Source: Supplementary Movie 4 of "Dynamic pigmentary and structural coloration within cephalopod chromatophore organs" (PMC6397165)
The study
The authors examine how chromatophore organs in the skin of the squid Doryteuthis pealeii interact with light, combining light microscopy with analysis of their proteins and pigments. Each organ has a central pigment cell (yellow, red or brown) holding a sac of pigment granules, wrapped by sheath cells; radial muscles pull it out into a thin, flat disc. Separate reflecting cells, iridocytes, lie deeper in the skin.

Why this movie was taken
It is a high-magnification view of a single expanded yellow chromatophore, part of the basic optical description. No dye or fluorescent marker is used; colours are those recorded by the camera under white-light illumination. The light comes from a hand-held fibre-optic light pipe, whose angle is gradually moved back and forth during the clip. There is one panel. No clock or scale bar is printed and the frame interval is not stated; the text does not say whether this skin was on a living animal or excised.

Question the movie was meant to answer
What does the light coming from one expanded yellow chromatophore look like across its surface, and does it change with the cell's shape or the angle of the light?

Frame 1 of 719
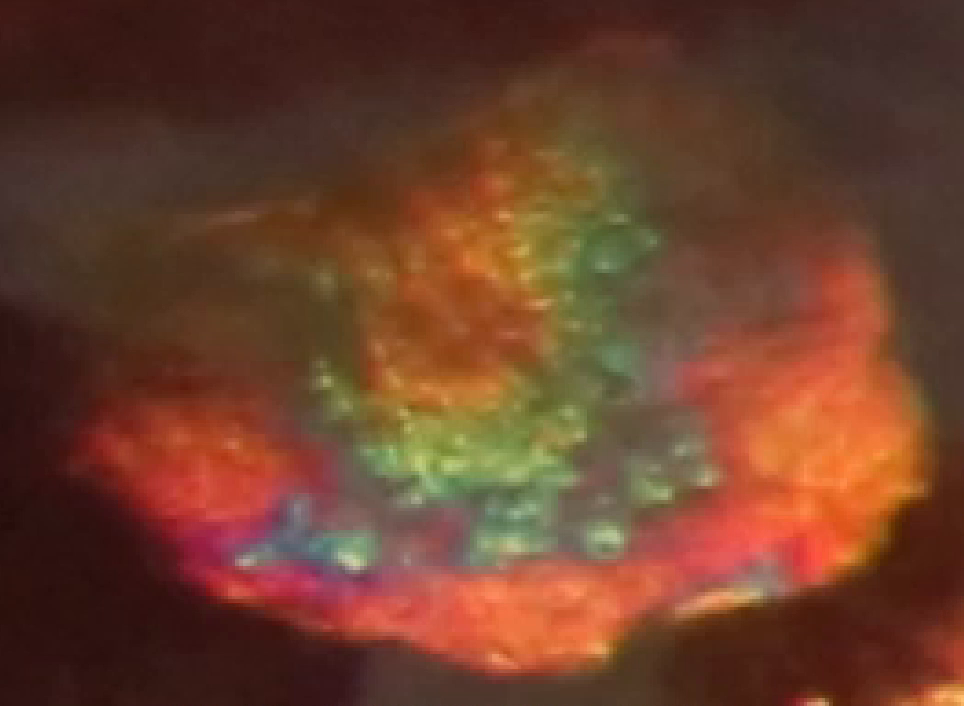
This yellow chromatophore is a small neuromuscular organ: an elastic sac of pigment granules inside one cell, folded sheath cells around it, and radial muscles anchored at its rim. In squid generally, motor neurons make those muscles contract and stretch the sac into a thin disc; on relaxation, elastic recoil closes it. The granules absorb short wavelengths, which is the classical source of the organ's colour. The iridocytes deeper in the skin instead reflect by interference from stacked reflectin plates, so their colour depends on angle. Moving the light pipe asks whether the chromatophore itself also has such angle-dependent reflection.

The organ is now expanded, with a broad, angular outline whose corners probably mark muscle pull, though no fibres are resolved. Its return of light is far from uniform. A granular, long-wavelength centre is bordered by glinting, shorter-wavelength patches, then by a bright long-wavelength margin along one side, while the opposite side is dim, probably because the light arrives obliquely. Yellow pigment alone should not produce blue-green glints, so some light is probably reflected before crossing the pigment. Sheath cells are a plausible source, but underlying iridocytes or surface glare remain possible; one frame cannot separate them.

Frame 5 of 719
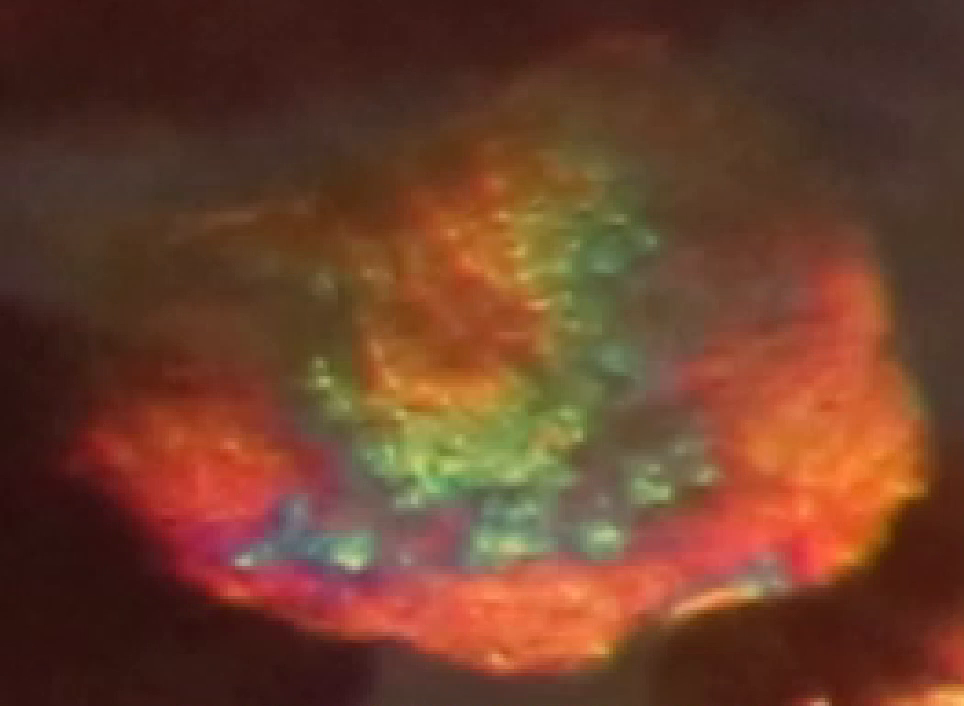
The chromatophore holds its expanded shape over these few frames: the angular outline keeps its corners, and the long-wavelength centre, the shorter-wavelength patches around it and the bright margin all stay in place. The radial muscles are probably still under steady tension, although this movie cannot show whether nerve activity sustains it or the skin is simply stretched.

The bead-like glints keep their arrangement relative to the pigment while a few dim or sharpen slightly. That persistence suggests they come from structures fixed in or just around the organ rather than from random flicker, but glare from a fixed surface contour would persist too. The small brightness differences are no larger than slight movement or refocusing could give, so they are not yet evidence of angle-dependent reflection. Sheath cells and underlying iridocytes both remain possible sources; a clear change in light angle without a change in cell shape would be more informative.

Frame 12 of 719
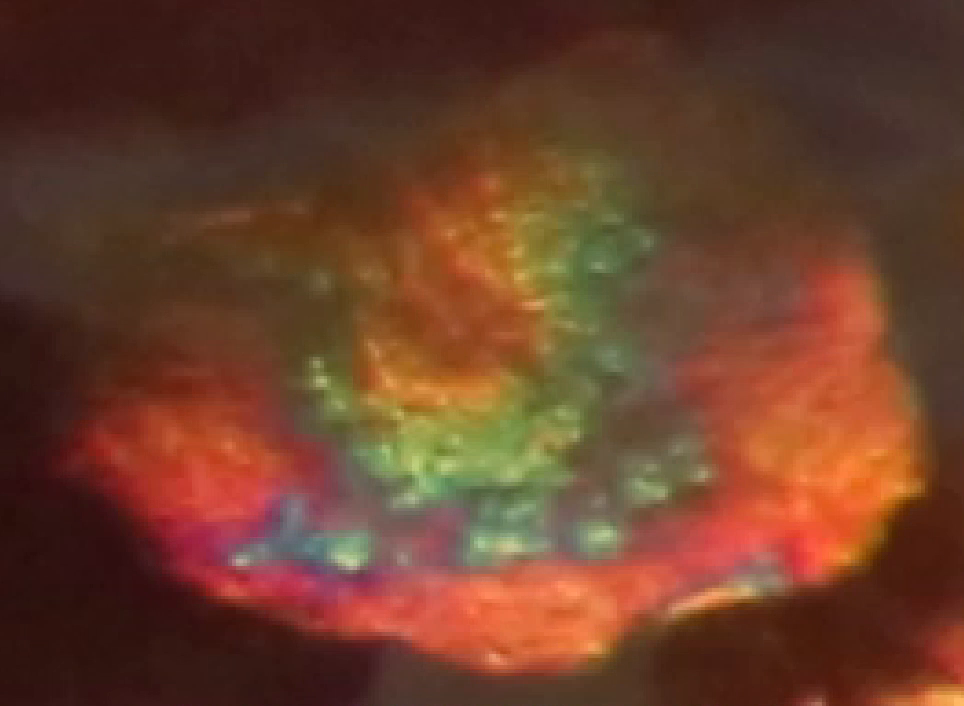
The chromatophore did not visibly change: it stays expanded, with the same corners and the same arrangement of long-wavelength centre, shorter-wavelength patches and bright margin. The radial muscles show no sign of pulling further or relaxing, but this is a weak test, because the clip holds each recorded picture for about six frames and this interval contains at most one fresh one. The apparent steadiness therefore says little about how long the organ can hold its shape or its colours.

Within that single view, neighbouring parts of one organ return quite different wavelengths at the same moment. That needs local differences in reflector spacing, tilt or overlying pigment, and does not depend on whether the sac is moving. The light pipe cannot be seen to have moved, so angle dependence is still untested, and the frames cannot tell sheath cells from iridocytes beneath.

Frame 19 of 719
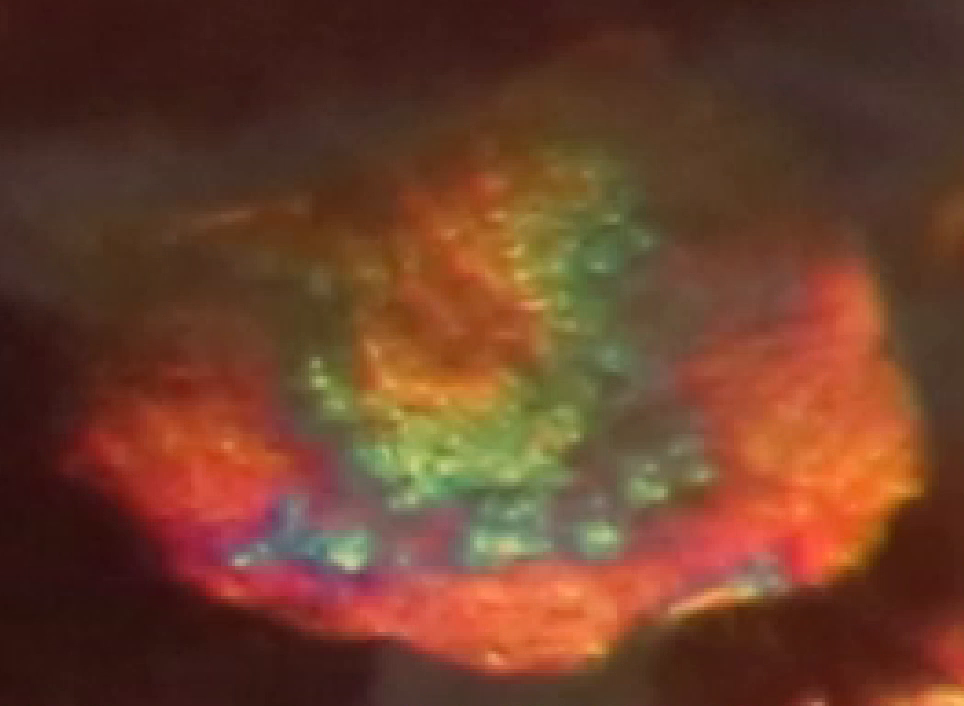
The chromatophore keeps its expanded shape and its reflected pattern, with no sign that its radial muscles are pulling or relaxing. The glints next to the pigmented centre and the long-wavelength margin stay in register with the same corners.

The one change lies outside the organ: in the skin beyond its bright flank, a faint long-wavelength patch appears in what was nearly uniform dark tissue. It does not build gradually; it is absent until about frame 17 and present in the next recorded picture. The organ has hardly shifted, so the patch itself has probably brightened. It may belong to a neighbouring chromatophore, either starting to expand or just catching the light as the pipe moves; too little of it is visible to choose. If the light is responsible, this would be an early sign that the angle is changing, but this chromatophore's own colours have not responded clearly, so its angle dependence remains untested.

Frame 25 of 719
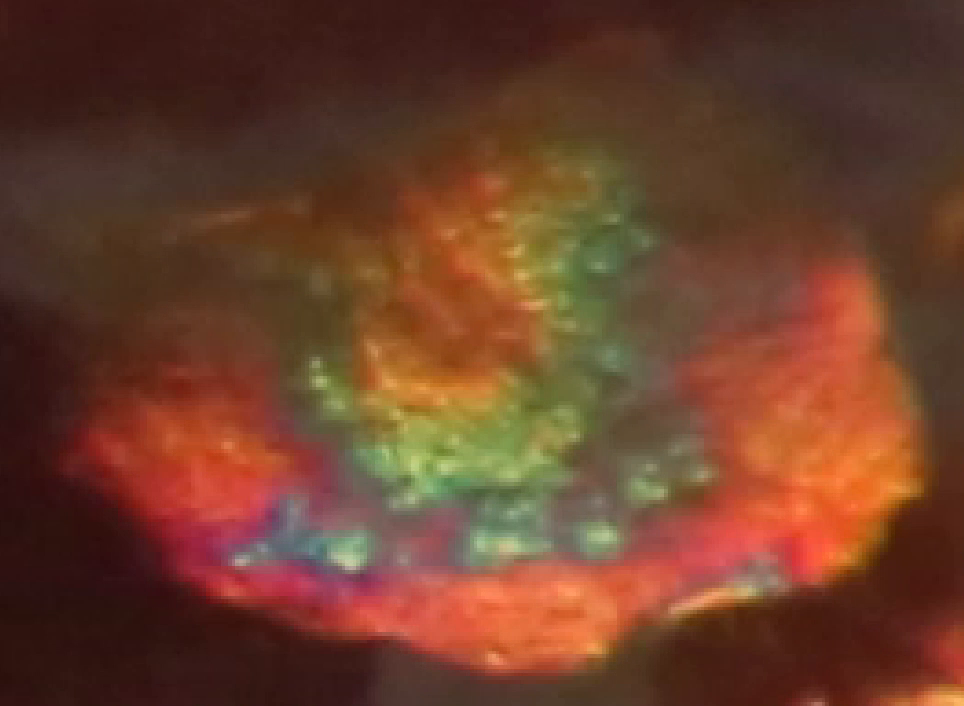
The chromatophore shows nothing new here, because frames 19 to 25 hold one and the same recorded picture. Its corners, granular centre, shorter-wavelength glints and long-wavelength margin therefore stay in place by repetition, and this is no evidence that the radial muscles are in steady tension.

For the same reason, the patch in the skin beyond the bright flank has not been shown to stop brightening or spreading. A neighbouring chromatophore still expanding and a light pipe still swinging both remain open until a fresh picture arrives. This organ's reflectors have still not been tested against a clear change in angle, and sheath cells and deeper iridocytes remain equally possible sources of its shorter-wavelength glints.

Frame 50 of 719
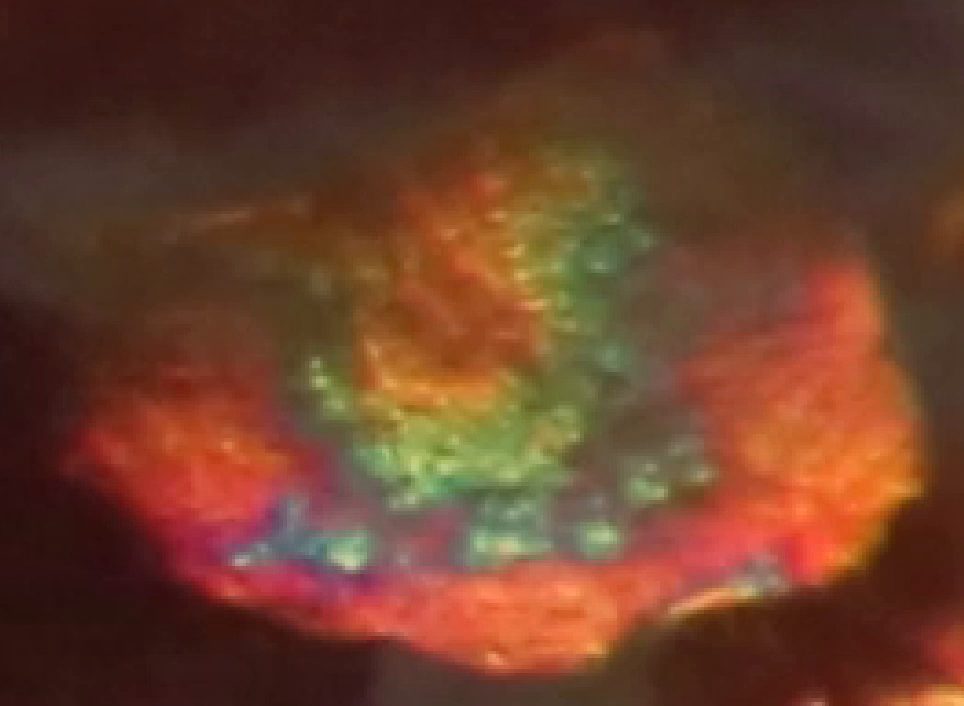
The chromatophore changes what it reflects without visibly changing shape. Up to about frames 33 to 37, the long-wavelength lobe on one flank brightens and spreads into the shaded side of the organ while the corners and bead-like glints keep their spacing. Radial muscle contraction or elastic recoil should have stretched or gathered those landmarks, so the light pipe probably tilted and lit tissue that was already expanded.

The patch in the skin beyond the opposite flank brightens with the lobe and lengthens into a band reaching the organ's upper corner. This favours shifting light over the neighbouring chromatophore expansion I left open earlier.

The retreat that follows is not a second event: from about frame 38 the clip runs the same pictures backward, so it does not show that the light returned or that the reflectors recovered. The glints change hue little, mainly turning from yellow-green toward green beside the brightening lobe. Angle therefore acts so far mostly on how much light each region returns; sheath cells, iridocytes and surface glare remain possible sources.

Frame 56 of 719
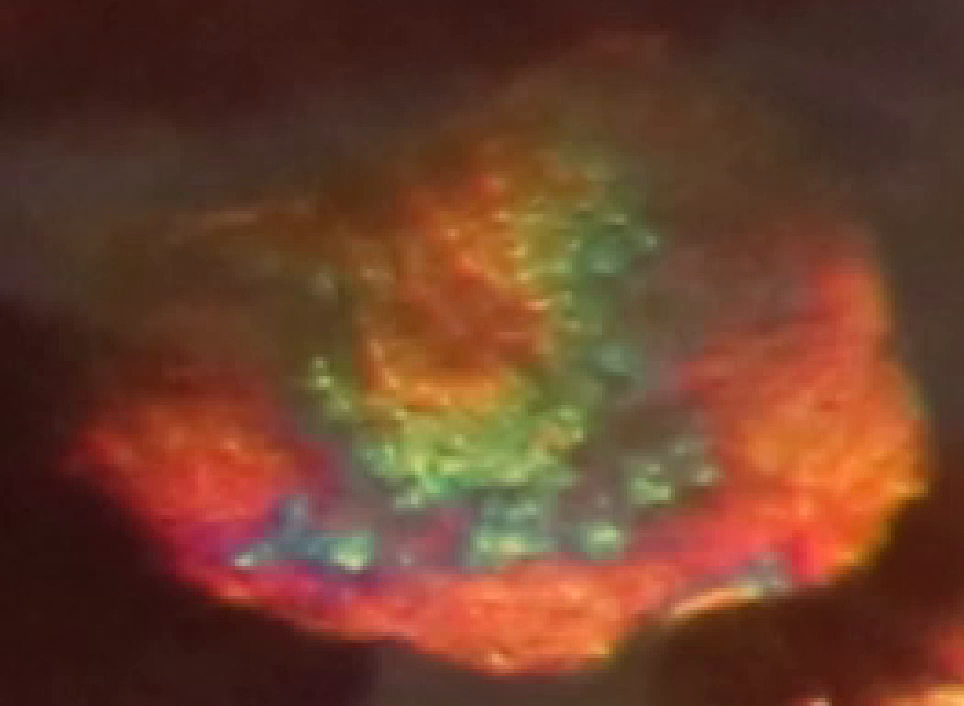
The chromatophore stays expanded, but these frames cannot report anything new about it, because the clip is still running its opening pictures backward. The same corners, glints and granular centre reappear exactly, so the absence of muscle pull or elastic recoil here is not fresh evidence.

The faint patch in the skin beyond the upper corner vanishes in a single step, which is simply its earlier appearance seen in reverse. Its loss should not be read as a neighbouring chromatophore retracting, nor as a second tilt of the light pipe. The most this stretch adds is a repeated look at the picture pair in which the patch is present in one and gone in the other: the flank of this organ differs only slightly between them, so a surface tilted differently from the organ could drop out of view with a small change of light. The glints keep their hue across that pair.

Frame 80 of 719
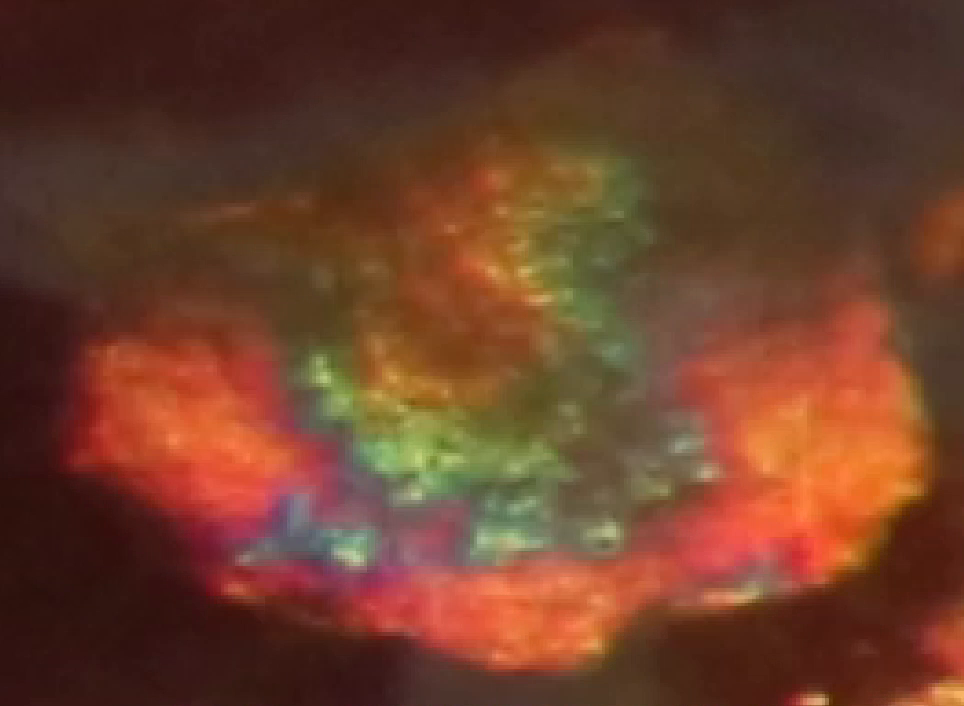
The chromatophore stays expanded, and for the first part of this interval the clip is still returning through its opening pictures. From about frame 69 new ones arrive, in which one flank slowly brightens. Then, between one picture and the next near frame 80, the organ redistributes the light it returns: the long-wavelength lobe on the other flank brightens and spreads into the shaded side, while glints across the granular centre and part of the margin near the lobe dim. The distances between landmarks hardly change, so neither muscle pull nor elastic recoil explains it; the light pipe has probably tilted.

Simultaneous gains and losses argue against simply brighter light and suggest that regions of the organ reflect in different directions, though uneven illumination or shadowing could do the same. The fading glints do not turn bluer. Those beside the lobe turn from yellow-green to green as they brighten, a local hue change that comes without stretch and may reflect angle or overlapping reflections.

A patch in the skin beyond the opposite flank appears with the lobe, again favouring shifting light over a neighbouring chromatophore expanding.

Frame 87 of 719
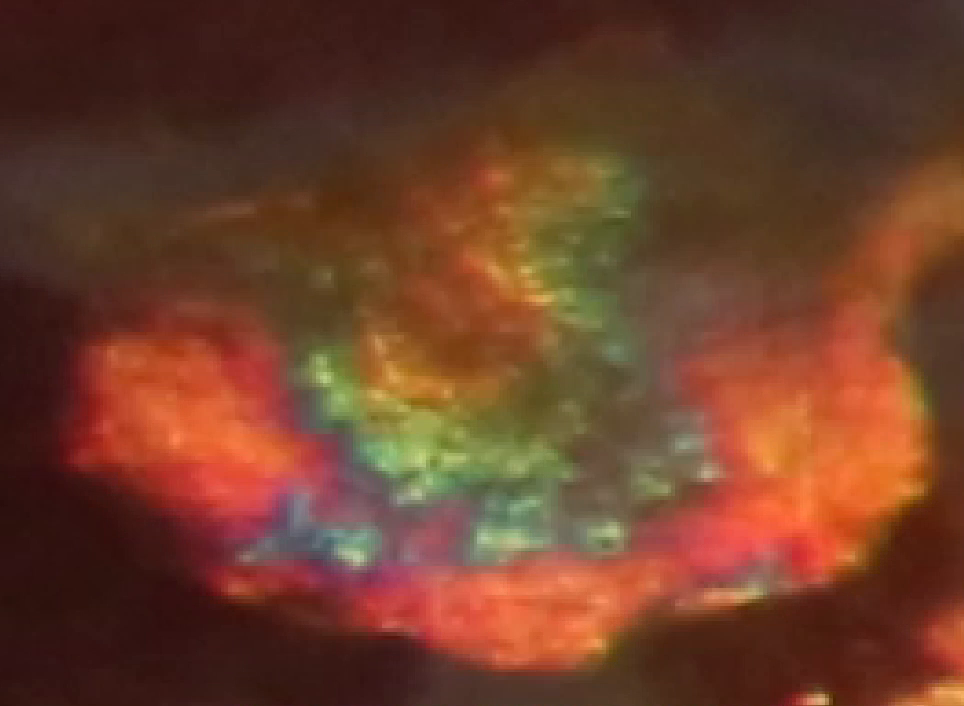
The chromatophore shows a long-wavelength band running outward from the upper corner of one flank, through the patch I had placed in the skin beyond it. The band appears between one recorded picture and the next; because each picture is held for about six frames, that abruptness says nothing about how fast the change really was.

A radial muscle pulling out a new arm should displace the corner or the neighbouring glints, but both stay put. More likely the light pipe tilted slightly and lit a strip already there, with a tilt different from the rest of the organ; a similar band was briefly visible in the same place around frames 33 to 37. The strip may be a continuation of the stretched margin or a neighbouring chromatophore overlapping it. Expansion of that neighbour remains possible.

My earlier view of the patch as separate from this organ is therefore less secure, and the corner may not be its true edge. The glints and opposite lobe keep their hue and brightness, adding no evidence for angle-dependent colour.

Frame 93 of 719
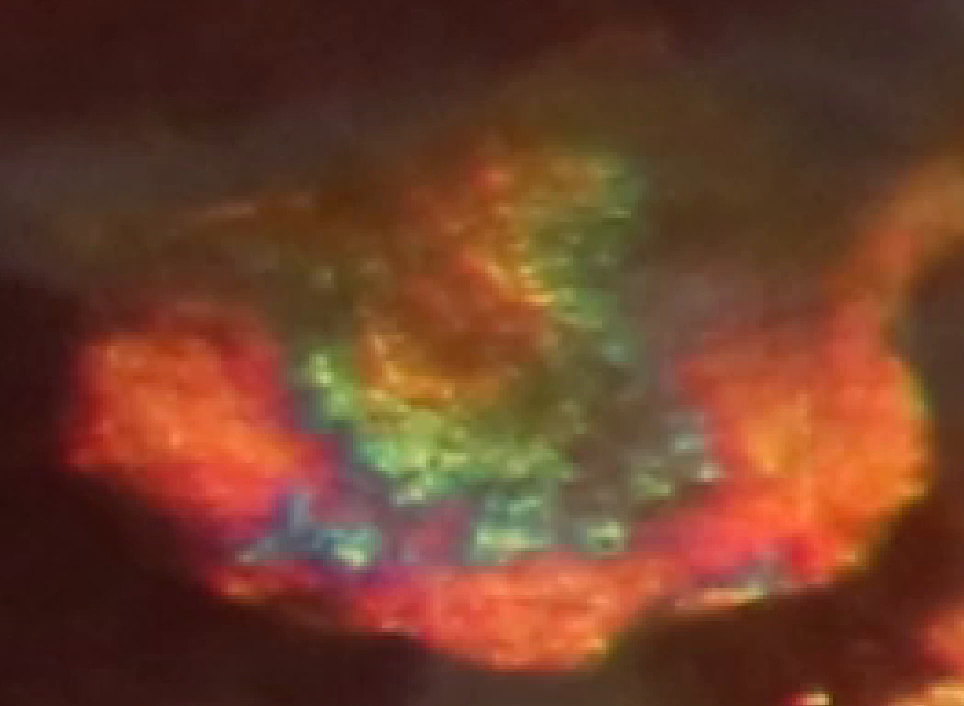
The chromatophore shows nothing new here, because frames 87 to 93 hold one recorded picture. Its corners, granular centre, shorter-wavelength glints and both long-wavelength flanks stay put by repetition, and this says nothing about the tension in its radial muscles.

The same applies to the band running outward from the upper corner of one flank. Its presence throughout does not distinguish a real strip of tissue from a momentary flash of surface glare, and does not show that the light pipe has paused. What the single view does show is that the band and the opposite flank lobe are lit together while the granular centre is comparatively dull, as expected if the two flanks and the centre face different ways. Whether the strip is this organ's stretched margin or an overlapping neighbour stays open, and there is no test yet of angle-dependent hue.

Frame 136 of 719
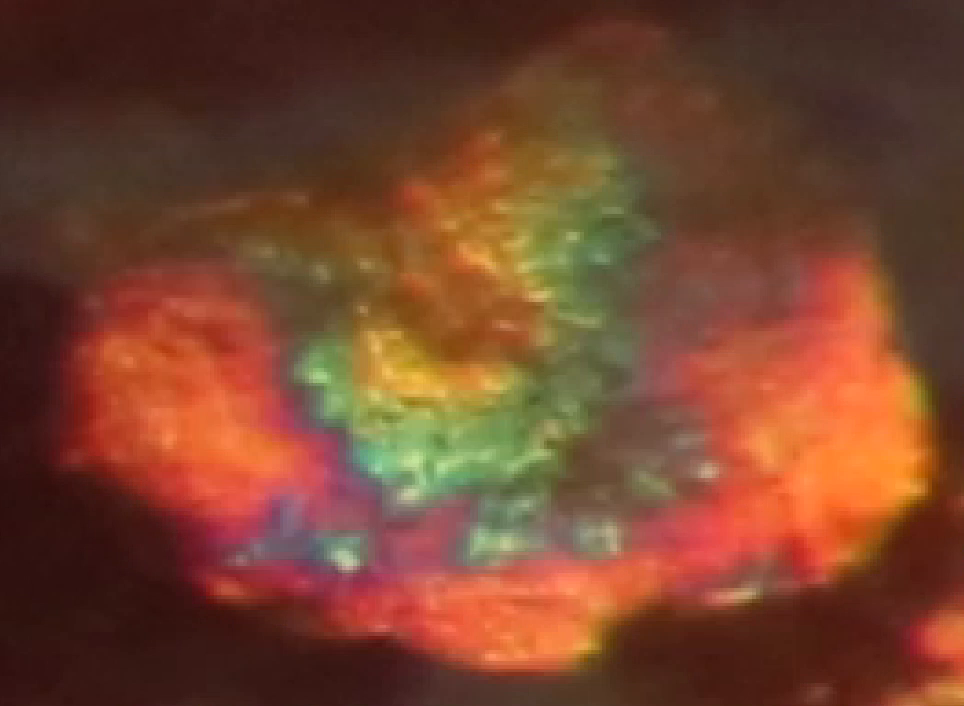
The expanded chromatophore stretches slightly further, and its inner colours shift with it. In the last seven frames its landmarks, glints and rim corners alike, move apart by about 1% in each direction, enlarging the organ by some 2% in area. Across the same step the crescent below the granular centre turns from orange toward yellow, and the adjoining glints from yellow-green toward blue-green, while staying bright. Dimming explains this poorly, and the flank lobe stays orange-red, so the camera's colour balance has not simply changed.

Stretching should thin the organ's layers, and thinner interference layers reflect shorter wavelengths, so slight extra radial pull or skin strain is a plausible cause. The flank lobe also brightens and spreads at this step, so light angle changed too and this step alone cannot separate them. Earlier in the interval, though, the band and lobe changed brightness while size and central hue barely moved, which favours stretch.

The outward band strengthens, then fades before the lobe brightens, so the two do not always vary in step as I suggested. Sheath cells and iridocytes are still unseparated.

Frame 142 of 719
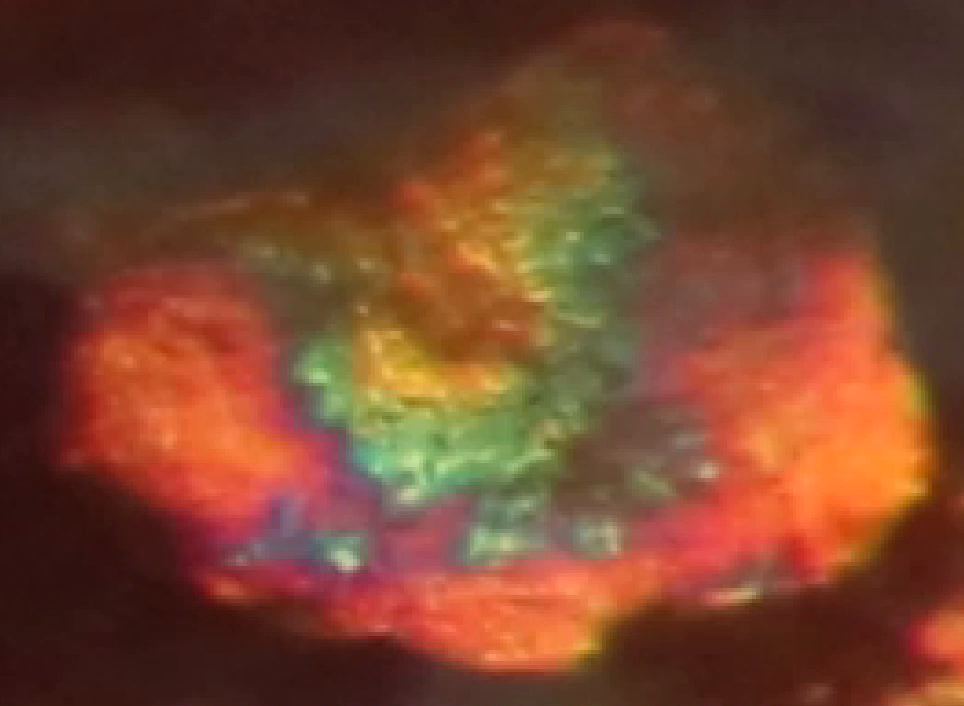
The chromatophore shows no further visible change of form or colour; its central crescent and adjoining glints keep the shorter-wavelength hues they took on by frame 136. This interval contains at most one fresh picture, so the persistence does not show that the light pipe has paused, nor that the slightly enlarged organ is being held by steady muscle tension.

The view does show an order across the organ. Below the centre, the returned light runs outward from long wavelengths through intermediate ones to blue-green and violet, then returns to long wavelengths at the margin. A gradual change in reflector spacing or layer thickness across the stretched sac could produce the outward sequence, as could a change in tilt over a curved surface, and the return at the rim may mark another interference order or a differently spaced reflector. Varying pigment thickness could contribute, and sheath cells and underlying iridocytes remain unseparated.

